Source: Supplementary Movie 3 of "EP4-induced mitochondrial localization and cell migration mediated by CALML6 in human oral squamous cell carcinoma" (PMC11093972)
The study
The authors use cultured human oral cancer cells and mice to test what EP4, a prostaglandin E2 receptor, and calcium signalling do in cell migration.

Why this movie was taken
It belongs to the scratch assays on HSC-3 oral cancer cells. A confluent monolayer was scratched with a 1000 µl pipette tip, washed and filmed in bright field; no fluorescent marker is shown. Left panel, labelled "sh CTRL": control cells. Right panel, labelled "EP4 overexpression": cells given extra human EP4 with a lentivirus. The central band in each panel is the scratch, with the cell sheets on either side. The assay is described as lasting 10 h; no clock, frame interval or scale bar is shown.

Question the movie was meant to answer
How does the scratch change over time in each panel, and does EP4 overexpression make any difference?

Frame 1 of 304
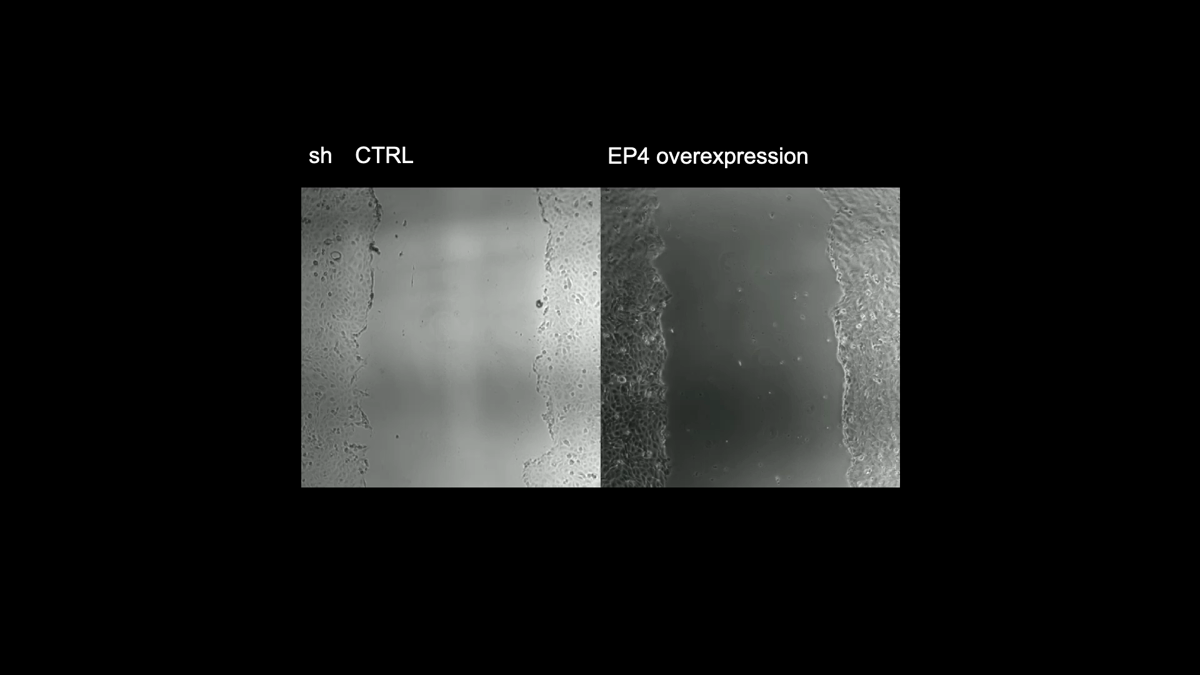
Two sheets of HSC-3 cells, an epithelial line from oral squamous carcinoma, have just lost their neighbours along the scratch, leaving bare substrate between two free margins. In epithelial sheets generally, lost contact and local injury signals let margin cells polarise: Rac- and Arp2/3-driven actin pushes lamellipodia outward, new adhesions grip the substrate, myosin pulls the cell body forward, and junctions draw the rows behind along. Over hours, division can also add cells.

The experiment asks whether more EP4 changes that advance. EP4 binds prostaglandin E2, which many carcinoma cells make themselves, and classically signals through Gs and cAMP; the authors also test a link to calcium. Bright field shows only the outcome, not these signals.

Neither population has visibly begun to close the wound. Both sheets are packed up to ragged margins, and those of the EP4 cells are thickened and refractile, probably where the tip tore and rolled cells back; no broad lamellipodia are resolved. Small bodies in the EP4 gap are probably debris or detached cells rather than migrants. The two gaps start about equally wide, so later differences should reflect advance rather than a head start. Optical contrast differs between panels, so cell texture cannot be compared fairly.

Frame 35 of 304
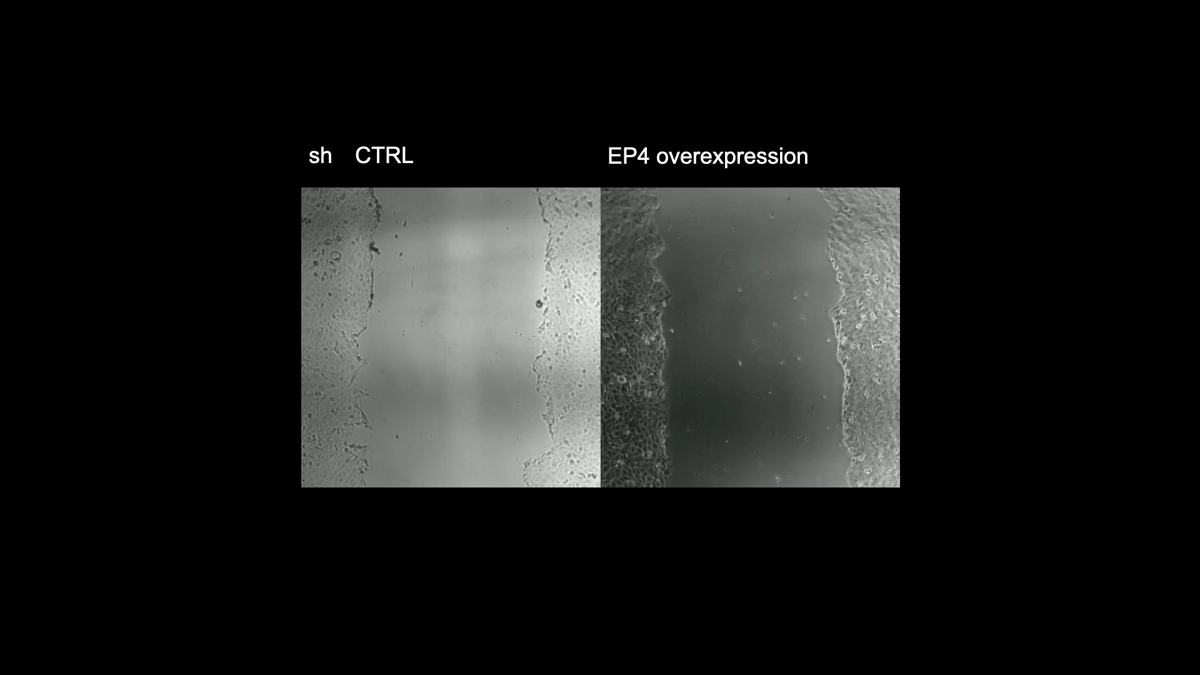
Neither HSC-3 population has visibly advanced: both margins keep the same outline, down to individual projections, and the cells behind them neither shift, round up nor divide. The small bodies in the EP4 gap also stay put, which does not yet show whether they are attached.

A pause before closure would be plausible, since wounded epithelial sheets often need time to reorganise actin, build new adhesions and polarise their front rows. But this stillness is probably too complete for that. If the frames spanned the 10 h evenly, about an hour would have passed, and living margin cells would normally ruffle or retract while cells inside the sheet jostled. More likely, the movie is holding one early time point, or very little real time has passed. The interval therefore gives no measure of a lag and no evidence for or against an effect of EP4.

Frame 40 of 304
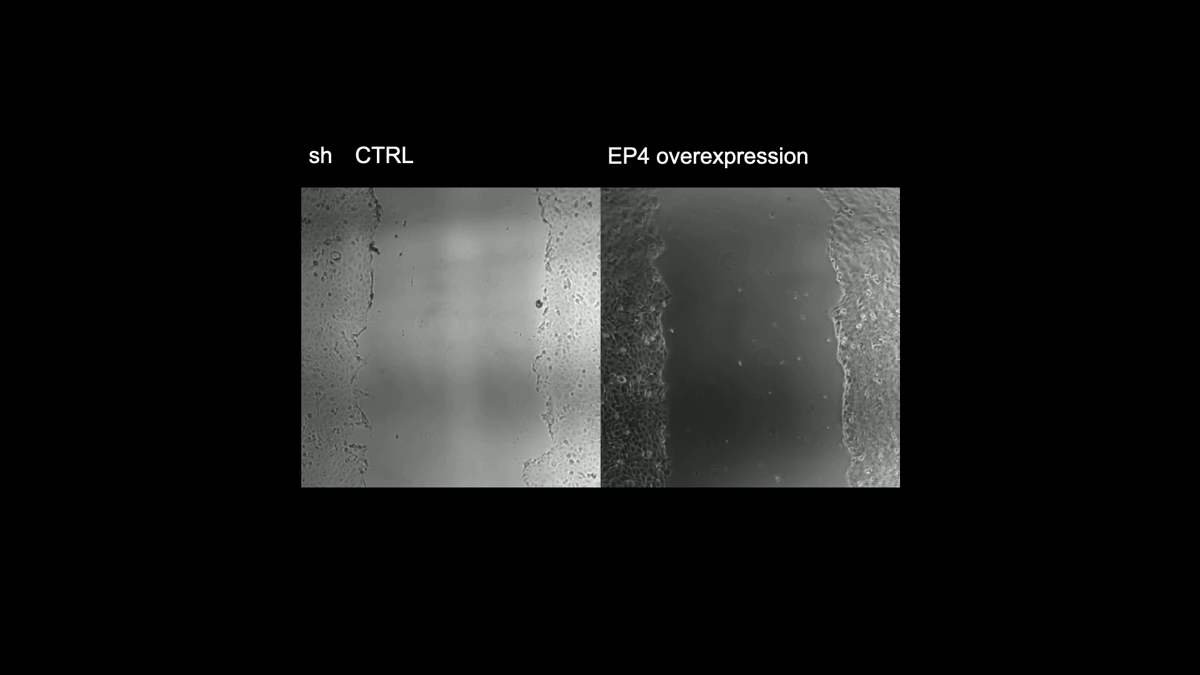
Both HSC-3 sheets remain where they were: the control and EP4-overexpressing margins keep every notch and projection, and cells in the rows behind hold their positions and shapes. Even along the EP4 margin, individual rounded, refractile cells can be matched one for one, with no new protrusion beyond them. The small bodies in the EP4 gap have not drifted either.

The only difference is a slight, smooth shift in background brightness, which reflects illumination or video encoding rather than cells spreading into the gap. This supports the earlier suspicion that the movie is still holding one early time point, so the stillness says nothing about whether extra EP4 shortens the delay before margin cells polarise and move.

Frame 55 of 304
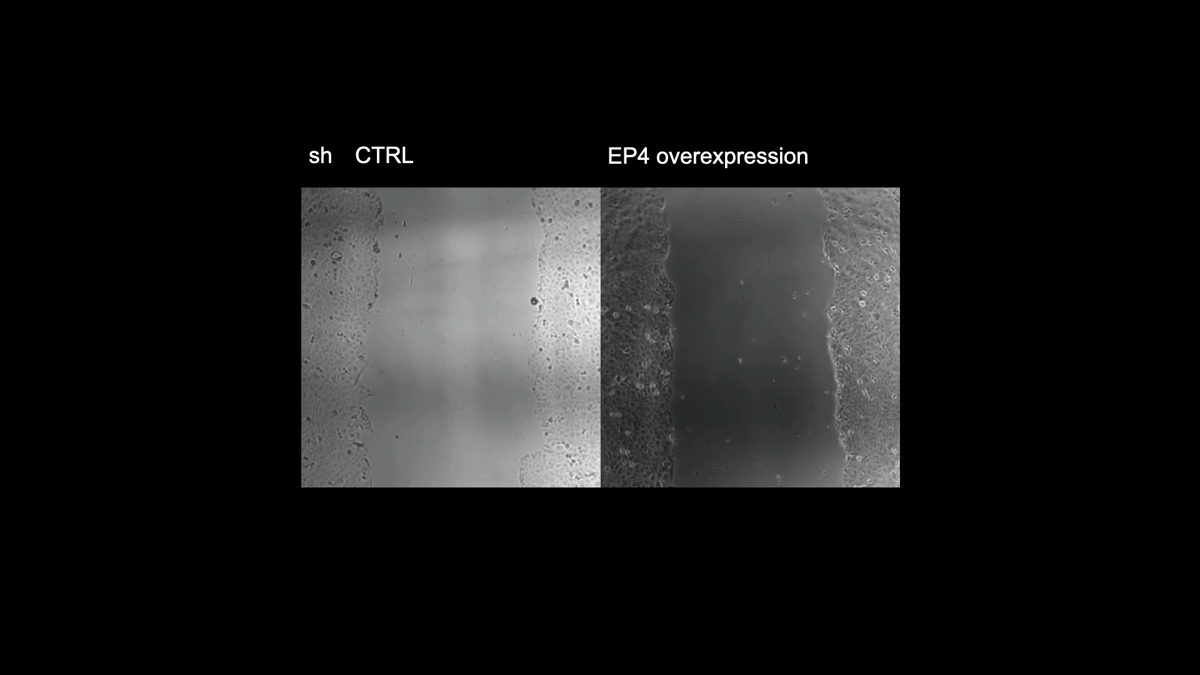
Both HSC-3 sheets have now begun to close the wound. Each margin has moved a short way onto bare substrate, while most small bodies in the gaps have stayed put, so the cells advanced rather than the field shifting. The margins were unchanged at first and moved only later, which supports the idea that the movie holds discrete time points, so no speed or lag can be read from it.

The control margins have lost many of their dark, curled fragments and sharp spurs, and the EP4 margins have filled notches and become smoother. Probably the torn, rolled-back cells are respreading, then gripping the substrate and pulling their neighbours along through intact junctions. The fronts stay continuous, with no cells seen breaking away.

Rounded, refractile cells remain about as common in the EP4 sheets, but in new places; they could be dividing, dying or loosely attached. The two gaps have each lost under a tenth of their width, the EP4 gap at most marginally more, so no clear EP4 effect is visible yet.

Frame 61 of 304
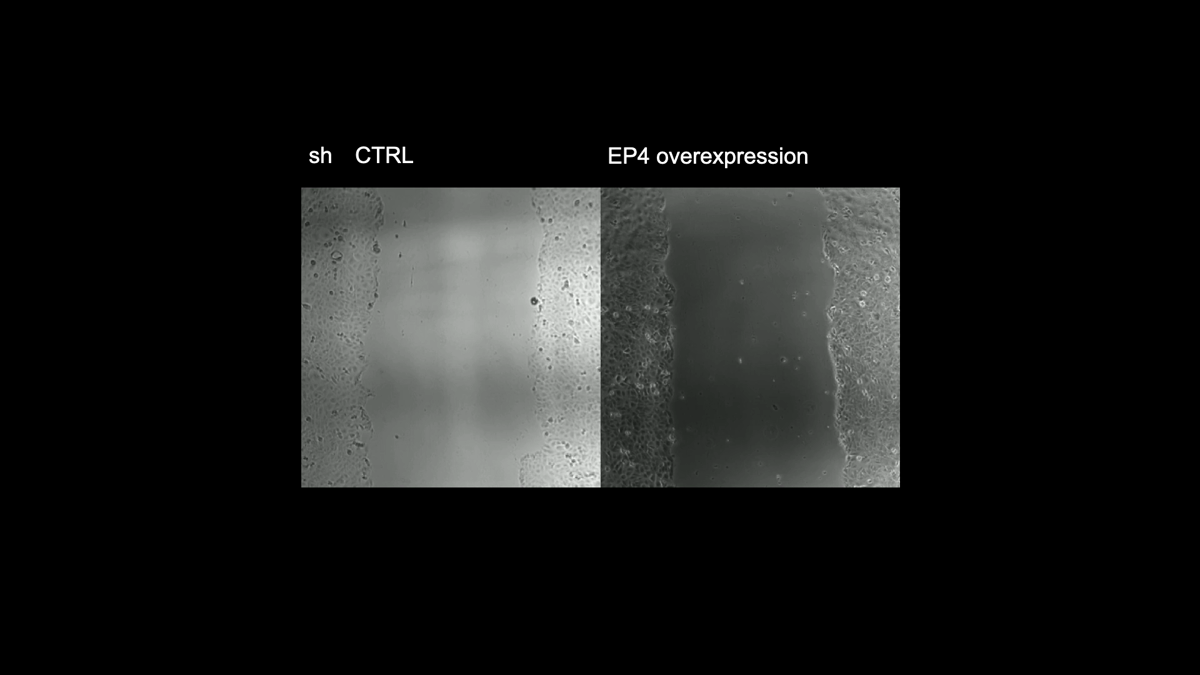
Neither HSC-3 sheet has visibly advanced further: the control and EP4-overexpressing margins keep the small gain already made, with every bulge and notch in place, including the cluster of dark, curled cells on one EP4 front. Cells in the rows behind also hold their shapes and neighbours.

The rounded, refractile cells in the EP4 sheet have not split, flattened or detached, so whether they are dividing, dying or loosely attached remains open. Migrating fronts normally keep ruffling even when their net advance stalls, so complete stillness straight after a step forward fits a second held time point better than a biological pause. The stillness therefore gives no evidence that either population has slowed or that extra EP4 changes migration; that comparison has to wait for the next real advance.

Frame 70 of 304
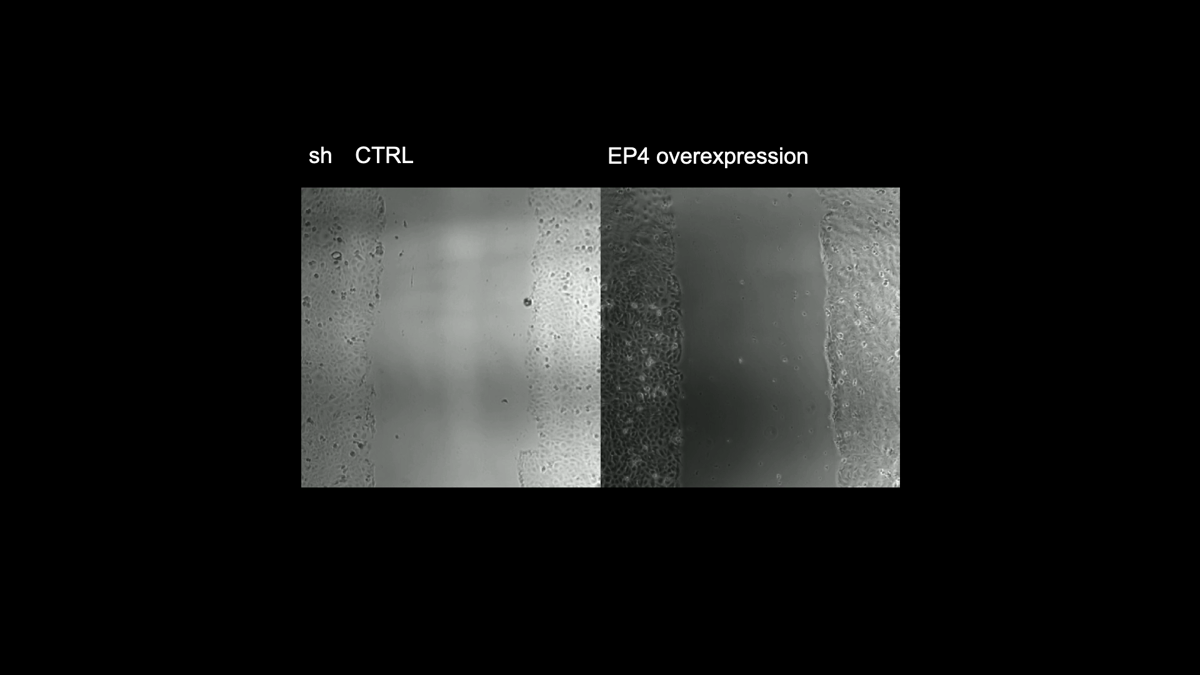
Both HSC-3 sheets have advanced again as coherent fronts, and the EP4-overexpressing margins have straightened as they moved. The deep bay in one EP4 front has filled, and its dark, curled cluster no longer stands out. Cells bordering a bay probably crawl in from several sides, while tension along the linked edge holds back projections; actin cables often do this in epithelia, but none can be resolved here.

The control front carries a large dark, round body forward with it, probably a dead cell or debris stuck on the sheet. Bodies in the EP4 gap mostly stay put, which confirms that the cells themselves moved. Many rounded cells in the EP4 sheet can no longer be matched, so their fate is unknown.

The EP4 gap has narrowed perhaps slightly more than the control gap, but the difference is too small to call an effect. Stillness followed by another step supports held time points, so speed remains unreadable.

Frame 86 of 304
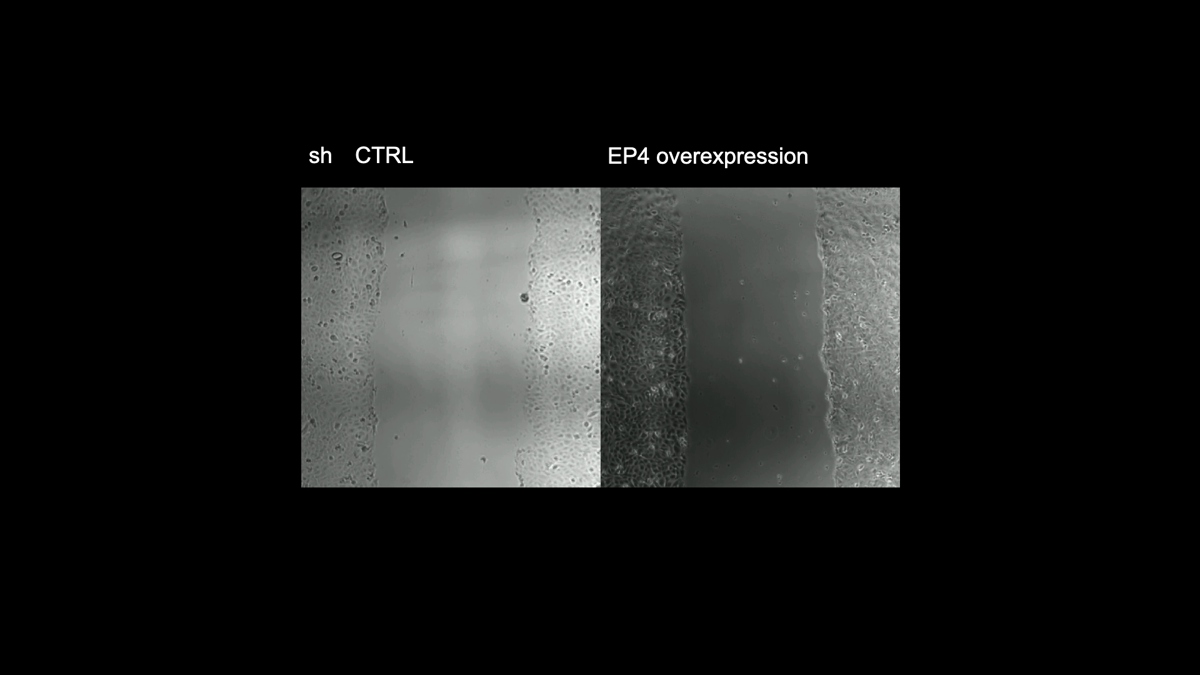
Both HSC-3 sheets take another short step into the wound, still as continuous fronts. The EP4-overexpressing cells gain ground on both sides, but one of their margins, straighter before, now bows into shallow bulges and bays. Some cells are probably protruding and gripping better than their neighbours, so any edge tension is not enough to keep the front straight. No distinct leader cells or breakaway migrants can be resolved.

Many rounded, refractile cells in that same EP4 sheet have disappeared from their old places, and others appear elsewhere. Such turnover would fit cells rounding for mitosis and respreading, but loose cells drifting away would look similar, and no division can be followed.

The control cells also advance, carrying the dark round body further with their front. The EP4 gap has perhaps closed slightly more, a tentative lead. Both sheets were still before this step, so held time points remain likely and speed cannot be read.

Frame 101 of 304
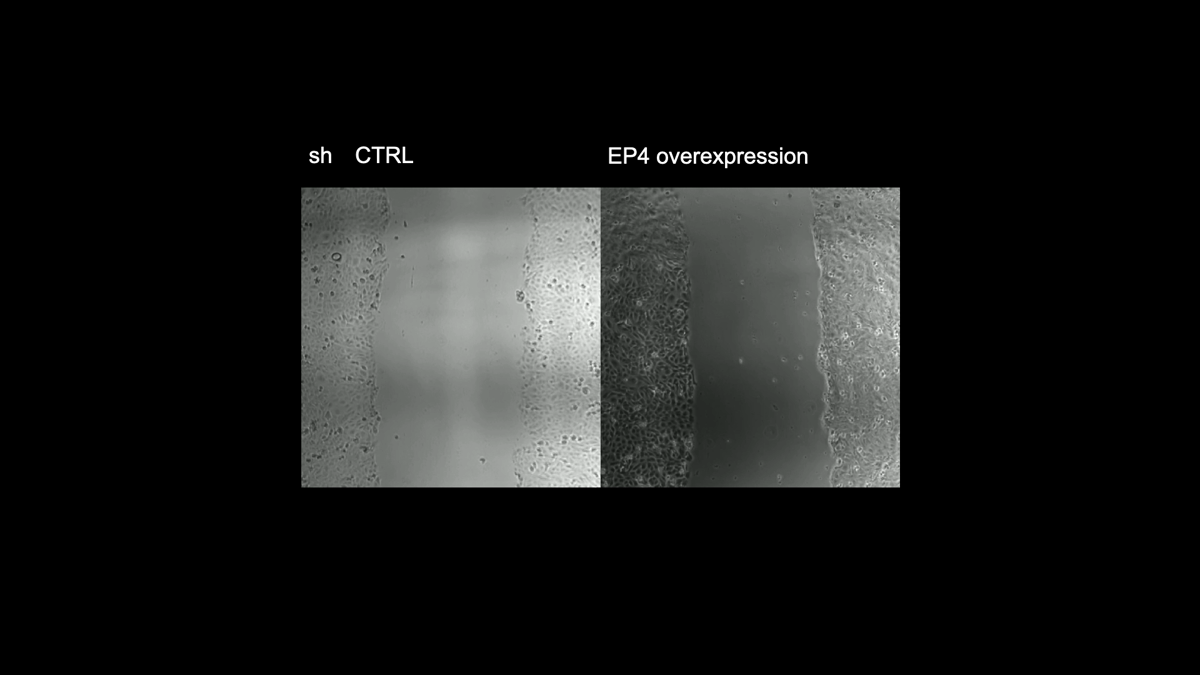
Both HSC-3 sheets hold still and then make one further step into the wound, and the EP4-overexpressing cells gain more ground. Both EP4 fronts move past stationary bodies on the substrate, while the control fronts creep forward by less. The EP4 gap has now lost about a quarter of its starting width, against about a sixth for the control gap, so the lead is firmer, although one field per condition cannot establish an effect.

In the EP4 sheet with the straighter front, the thickened, refractile edge has thinned into a clearer mosaic of flattened cells, probably because cells keep respreading after the scratch. Bright rounded cells are still about as common behind that edge, but in new places. The opposite EP4 sheet also shows rounded cells, some in pairs. Mitotic rounding is plausible, but no division can be followed, and dying or loose cells remain possible.

At the control front, the dark body has become a cluster of smaller pieces, which fits a dead clump breaking up or aggregated cells loosening.

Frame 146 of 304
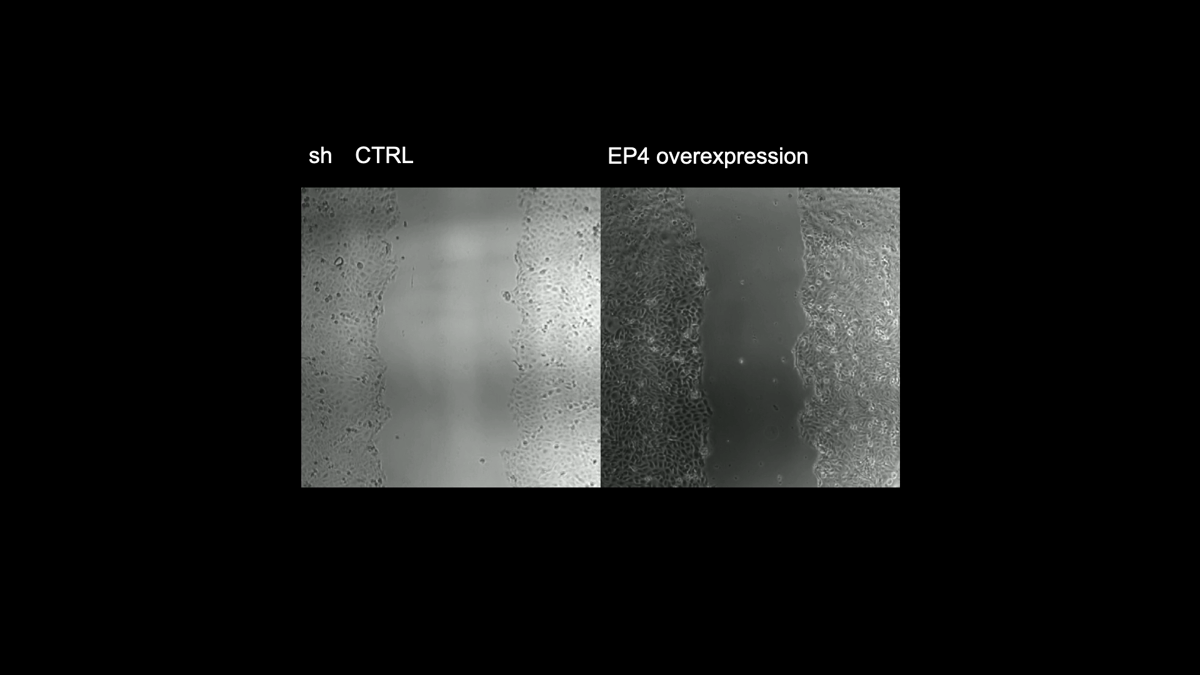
The EP4-overexpressing HSC-3 cells now clearly outpace the controls: across three further steps, both EP4 fronts advance and their gap loses roughly a quarter of its width, against about an eighth for the control gap. This strengthens the EP4 lead, though it is still one field each.

One EP4 front has broken into broad lobes separated by bays. The same lobes persist and grow from step to step, overrunning bodies on the substrate, so some stretches of margin stay ahead. Cells there probably protrude and grip in concert, drawing linked rows along. Stronger EP4 signalling could favour this, but it cannot be seen here, and HSC-3 control cells in a companion film of the same study also form a lobed front, so lobes alone are not a sign of extra EP4. The opposite front advances more evenly. Rounded cells keep changing places between steps, with no division traceable.

The control cells also advance, carrying the dark cluster, along ragged but continuous edges.

Recent steps are evenly spaced, so if both panels share one sampling interval, relative speeds can be compared, though absolute speed cannot.

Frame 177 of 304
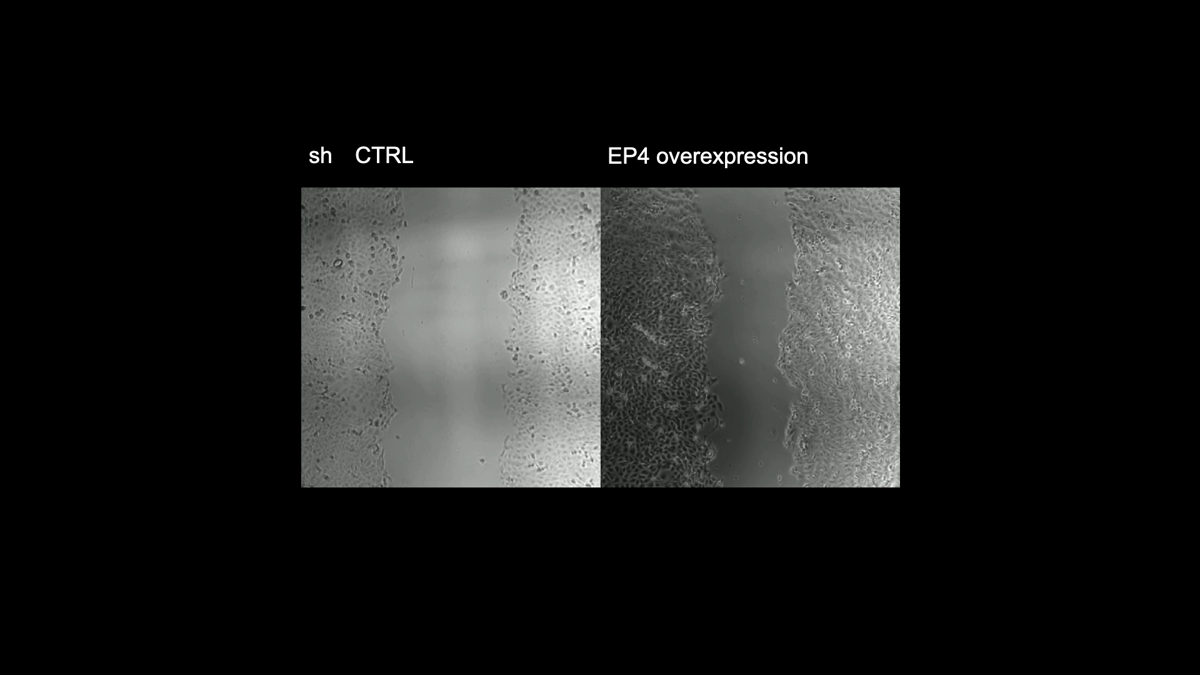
The EP4-overexpressing HSC-3 cells extend their lead: in two more steps their gap again loses about a quarter of its width, against roughly a tenth for the control gap. Both EP4 fronts contribute and both panels show the same stepping, so the difference is consistently in the cells' advance, though still from one field each.

The lobed EP4 front keeps its main lobes while its lowest bay largely fills. The opposite front, more even before, now develops bulges and a bay of its own, so uneven pushing appears on both sides. Probably stronger protrusion and grip in some stretches pull linked neighbours forward, since no cells break away.

Behind the lobed front, many rounded cells are gone and the sheet looks flatter, with elongated cells. Respreading as the sheet stretches is plausible, but loss of loose cells or a focus shift could contribute.

The control sheet shows more conspicuous dark, round cells, which may be mitotic, dying or loosely attached; none can be followed through division.

